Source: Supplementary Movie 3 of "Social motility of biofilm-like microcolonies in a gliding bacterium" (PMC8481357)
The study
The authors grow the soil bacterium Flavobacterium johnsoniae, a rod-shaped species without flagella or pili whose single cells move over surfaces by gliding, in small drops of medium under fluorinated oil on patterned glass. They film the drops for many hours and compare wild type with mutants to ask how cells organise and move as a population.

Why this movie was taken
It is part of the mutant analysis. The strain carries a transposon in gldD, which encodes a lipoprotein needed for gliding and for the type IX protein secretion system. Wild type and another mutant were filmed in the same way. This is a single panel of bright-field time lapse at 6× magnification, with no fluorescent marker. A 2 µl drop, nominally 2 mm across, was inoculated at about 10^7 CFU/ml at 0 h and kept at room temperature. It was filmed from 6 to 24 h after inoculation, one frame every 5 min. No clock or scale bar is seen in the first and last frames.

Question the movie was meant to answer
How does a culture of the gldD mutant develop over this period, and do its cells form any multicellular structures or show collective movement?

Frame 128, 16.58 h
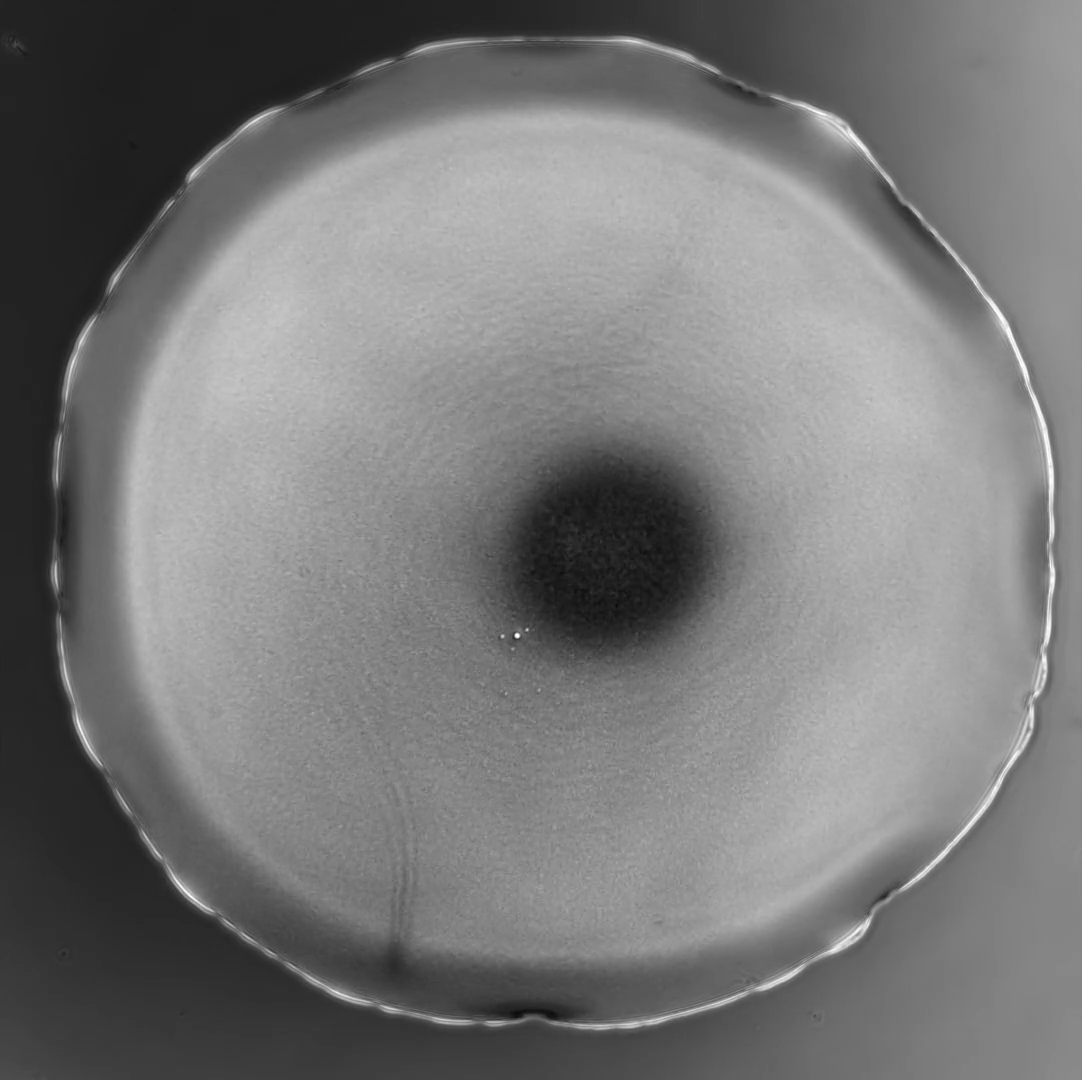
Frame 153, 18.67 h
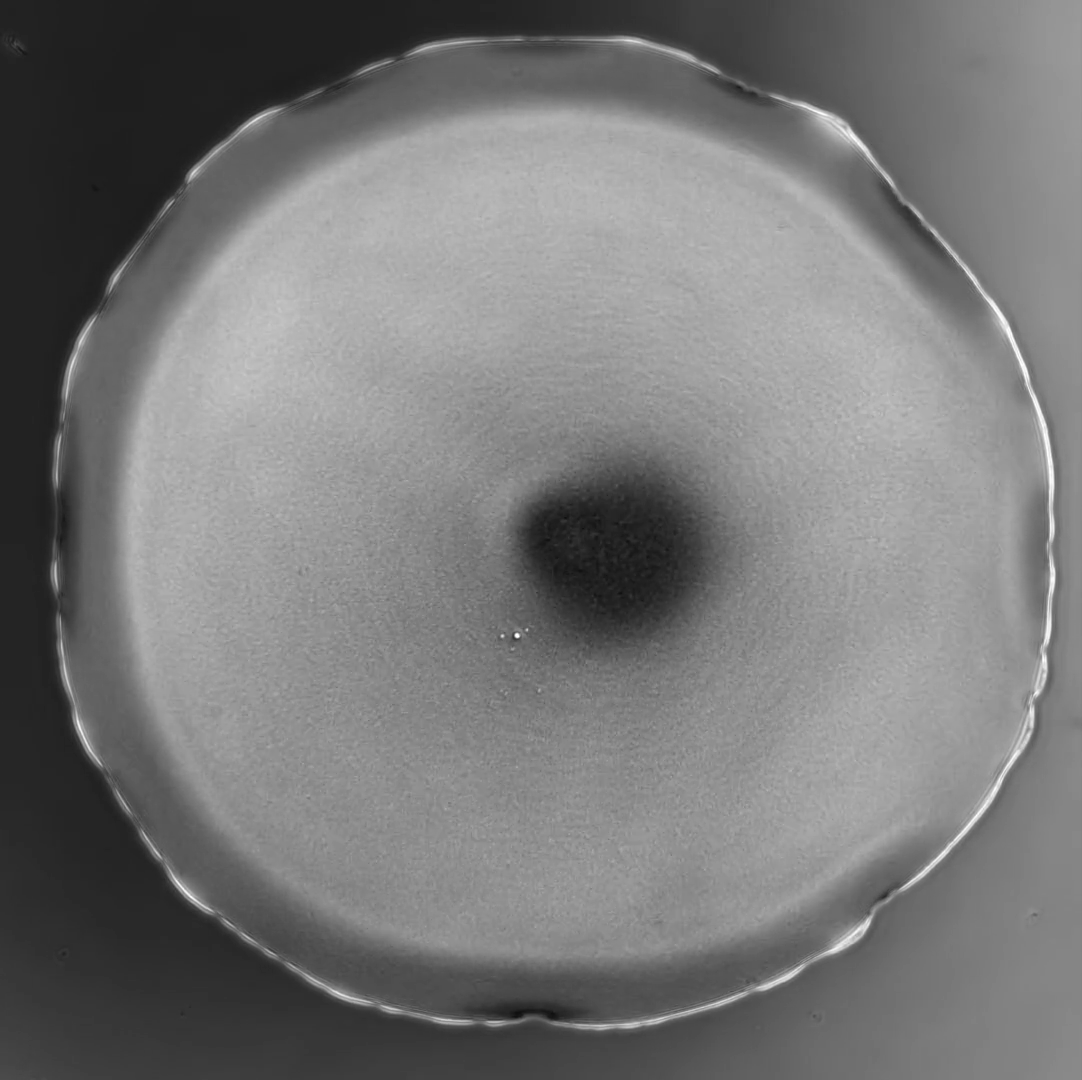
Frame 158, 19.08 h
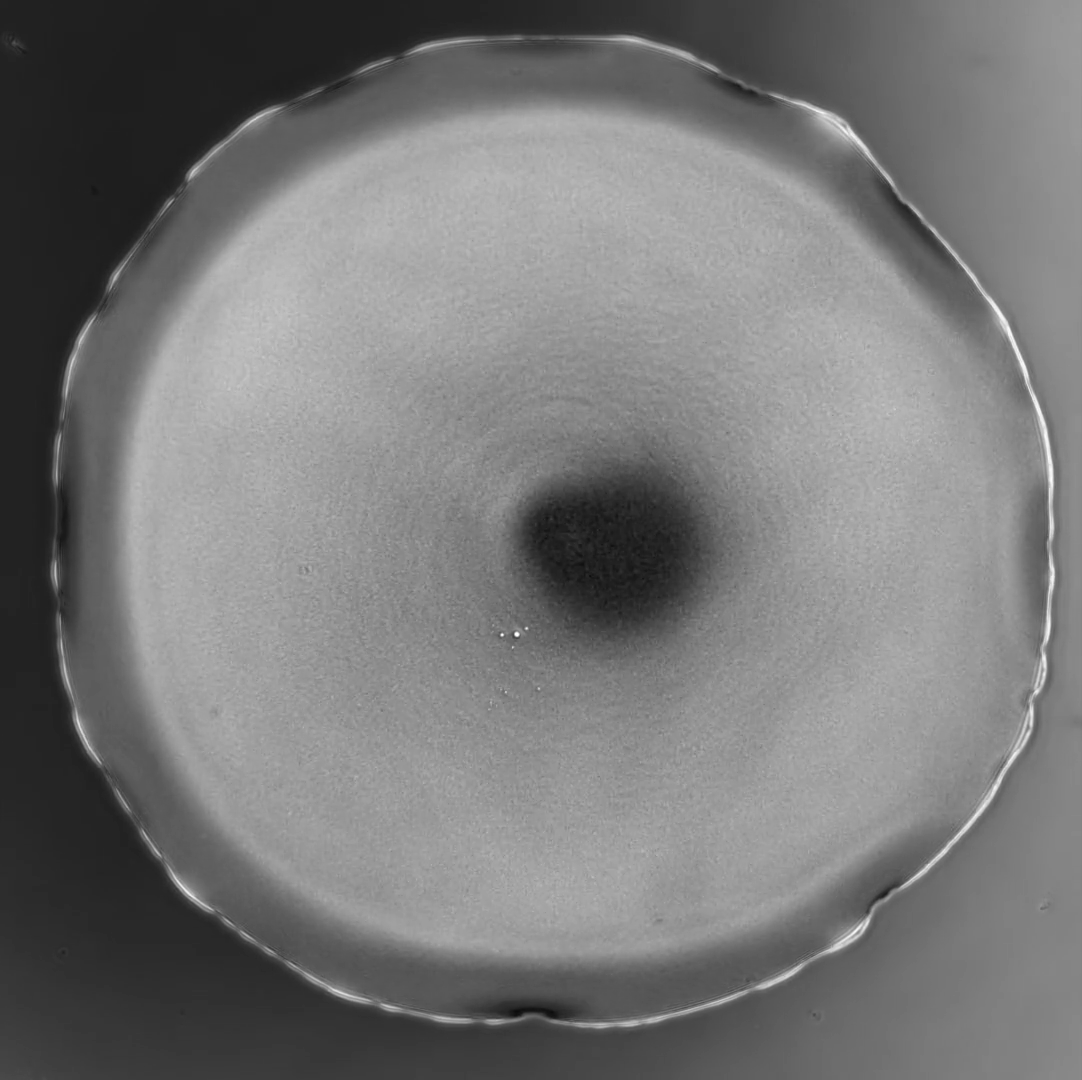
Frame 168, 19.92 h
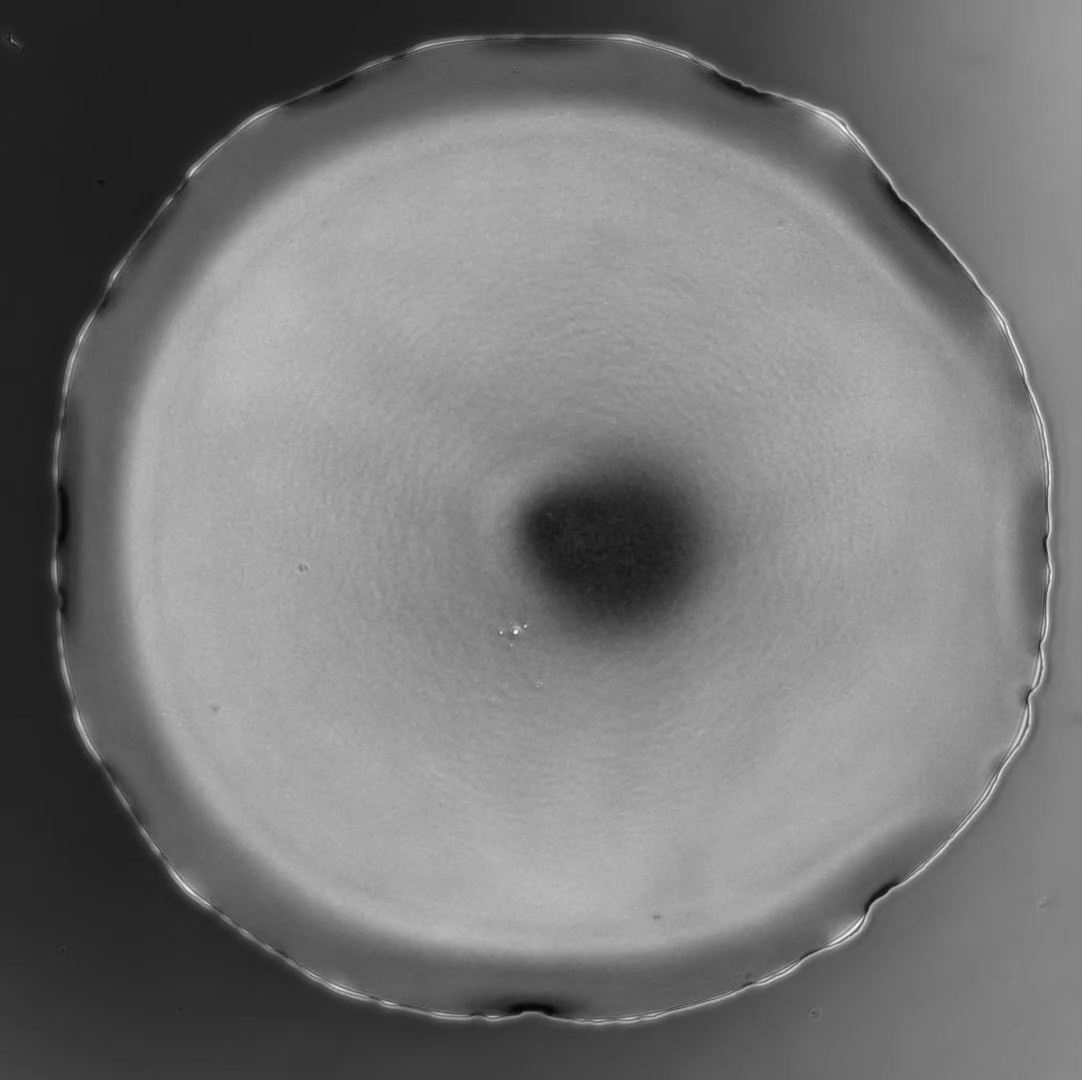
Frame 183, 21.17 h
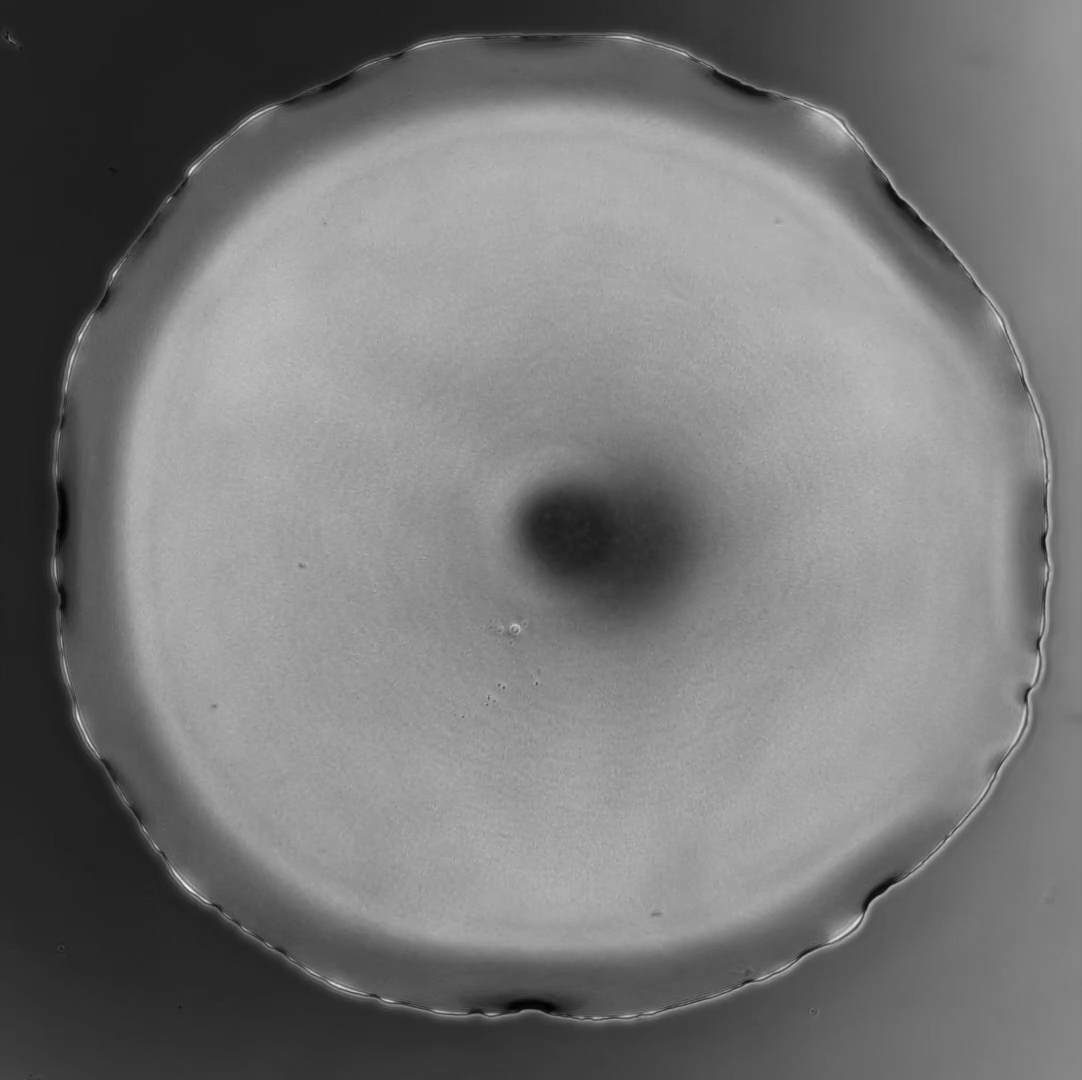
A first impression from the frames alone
A pool of mutant cells held for about 12 hours empties within half an hour and leaves no residue. Seen: the pool and its midline streak hold to about 18.4 h, the streak is gone by 18.58 h, and the pool's light loss falls from about 27% to 14% by 19.08 h while the average over the drop changes far less. No clump, strand or fixed edge is left. Established: Brownian motion moves a rod only tens of micrometres in this time, and gldD mutants do not glide, so bulk flow must carry the cells. Inference: this is an unplanned cohesion test, in which long crowding without GldD does not bind cells firmly. It also implies that the circulation holding the pool switched abruptly instead of fading, as if it crossed a threshold.

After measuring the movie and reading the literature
Currents scatter and regather mutant cells
In one drop, a dense cloud of non-gliding bacteria at the edge spreads out within about 40 minutes and partly regathers a few hours later; the spreading starts within a frame or two of an image shift also seen in films of two other drops, so an outside disturbance that stirs the liquid is a likelier cause than anything the cells do, though no flow or temperature was measured.

First, what was not tested: there is no temperature record, tracer or velocity, and only one gldD drop was filmed here. Cause and mechanism are inference.

The gldD mutant cannot glide, so large rearrangements of its cells should be passive. From 6 h a dark, rounded pool grows from the lower margin; after about 10.4 h a thin streak marks it, and it slowly broadens. Between frames 150 and 158 (18.42-19.08 h) the streak vanishes and the excess darkness falls to half in 20 min and 13 percent in 40 min. The right side darkens as the bottom clears. Diffusion would take a rod only tens of micrometres (established knowledge), so bulk flow is the reasonable inference.

The original reading needs two corrections. The pool was not emptied for good: it began to recover near 20.5 h, re-formed within 20 min at 22.0-22.3 h with streaks, then fluctuated. That favours a changing current over cells letting go of each other. And an internal threshold is not needed: image drift changes at 18.48-18.54 h in 3 of 3 drops (mutant, wild type, fjoh_0352), and the pool at 18.47 h. After frame 145 the drift of the three films is almost identical, and changes in drift of the other two track changes in the pool.

The evidence is limited. Fitting windows were chosen after looking. Without them, 2 of the 6 largest pool breaks (18.5 and 22.0 h) match breaks of the other drops, which chance gives in 12 percent of shifts. Some drift breaks have no pool response, the fluctuations after 22.3 h have no clear partner, and before 18 h the relation has the opposite sign. I therefore claim an external trigger only for the 18.5 h dispersal, at about 0.8, and temperature at 0.6.

Optics alone is unlikely: focus decays slowly, whereas the streak goes in two frames and darkness moves between quadrants.

As a cohesion test the event is weak. No clumps appear at this resolution, and the same detector finds young wild-type aggregates. Fine grain travels with the cells, shear is unknown and no other strain formed a comparable pool. The paper's 60x views show single gldD cells, but not in this pool. That gldD mutants form no biofilm is already published.

The source paper reports only the lack of microcolonies; Fig. 2b samples every 3 h and passes over the event. Convection of non-motile microbes is known. What remains is a caution: free cells in such drops may be moved by their surroundings. Logging temperature and adding beads to a killed-cell drop would settle it.

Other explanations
1. Internal threshold in cell-driven (metabolic or density) circulation. For: half the excess goes in 20 min; the early pool grows with the culture; later fluctuations lack matching drift breaks in the other drops. Against: drift changes at the same frame in 3 of 3 drops at 18.5 h; the pool re-forms at 22 h. About 0.13 as trigger; cell-made density may well help build the pool before 10 h.
2. Pure imaging artefact (focus, lighting, lens shift of the drop surface). For: focus and brightness drift from frame 152; interior absorbance is not conserved. Against: the streak goes in two frames while debris contrast changes by 4 percent (1.91 to 1.83) and rim sharpness by about 1 percent; bottom clears as right darkens; grains move the same way; no pool change of this size in the two other drops with the same drift. About 0.05.
3. Loss of cohesion, lysis or regulated dispersal. For: WT and fjoh_0352 colonies also thin out late. Against: regathering in 20 min at 22.0-22.3 h. About 0.02.
4. Cohesion test (a consequence rather than a cause). Consistent, but the pool absorbed only about 2.7 times more than its surroundings (0.260 versus 0.095), shear is unknown and there is no WT or killed-cell pool. Not a test of GldD; count 1 of 1 drop.

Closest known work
PMC12180493 (opened, passages): nearest in kind. Same: non-motile microbes at room temperature moved by bulk convection. Differs: metabolism of yeast clusters drives it, shown with tracers and inversion; here cause is inferred. It cites Benoit 2008, 'Buoyant plumes from solute gradients generated by non-motile Escherichia coli' (not opened). PMC8481357 (opened, source): same movie; reports only absence of microcolonies. PMC8444969 (opened, passages): gldD and other non-gliding mutants form no biofilm, so lack of firm cohesion is already known by a direct assay. PMC11858762 (search result only): convection patterns in evaporating nanofluid drops, no cells. Left as new: one gldD drop whose cell pool scatters and regathers, the first at a time of shared image drift. No such report was found in 7 searches of titles and abstracts, which is not proof of absence.

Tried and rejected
Duplicate or spliced frames: none found; the jump at frame 207 is a one-frame illumination change, not at 18.5 h. Shared flicker as proof of simultaneous filming: inconclusive. Whole-movie matching of the largest breaks with the two other drops: not significant, 2 of 6, 12 percent by chance. Drift speed as a predictor of pool rate: the first value I found (WT r -0.33, 0.007) weakens to 0.05 with different smoothing and is reversed before 18 h, so I no longer rely on it. Loss of grain as dissolving clumps: rejected, grains appear elsewhere. Matching haze shifts in WT and fjoh_0352: faint, not tested statistically. Pools in CCCP films: none seen, but colonies are already there.

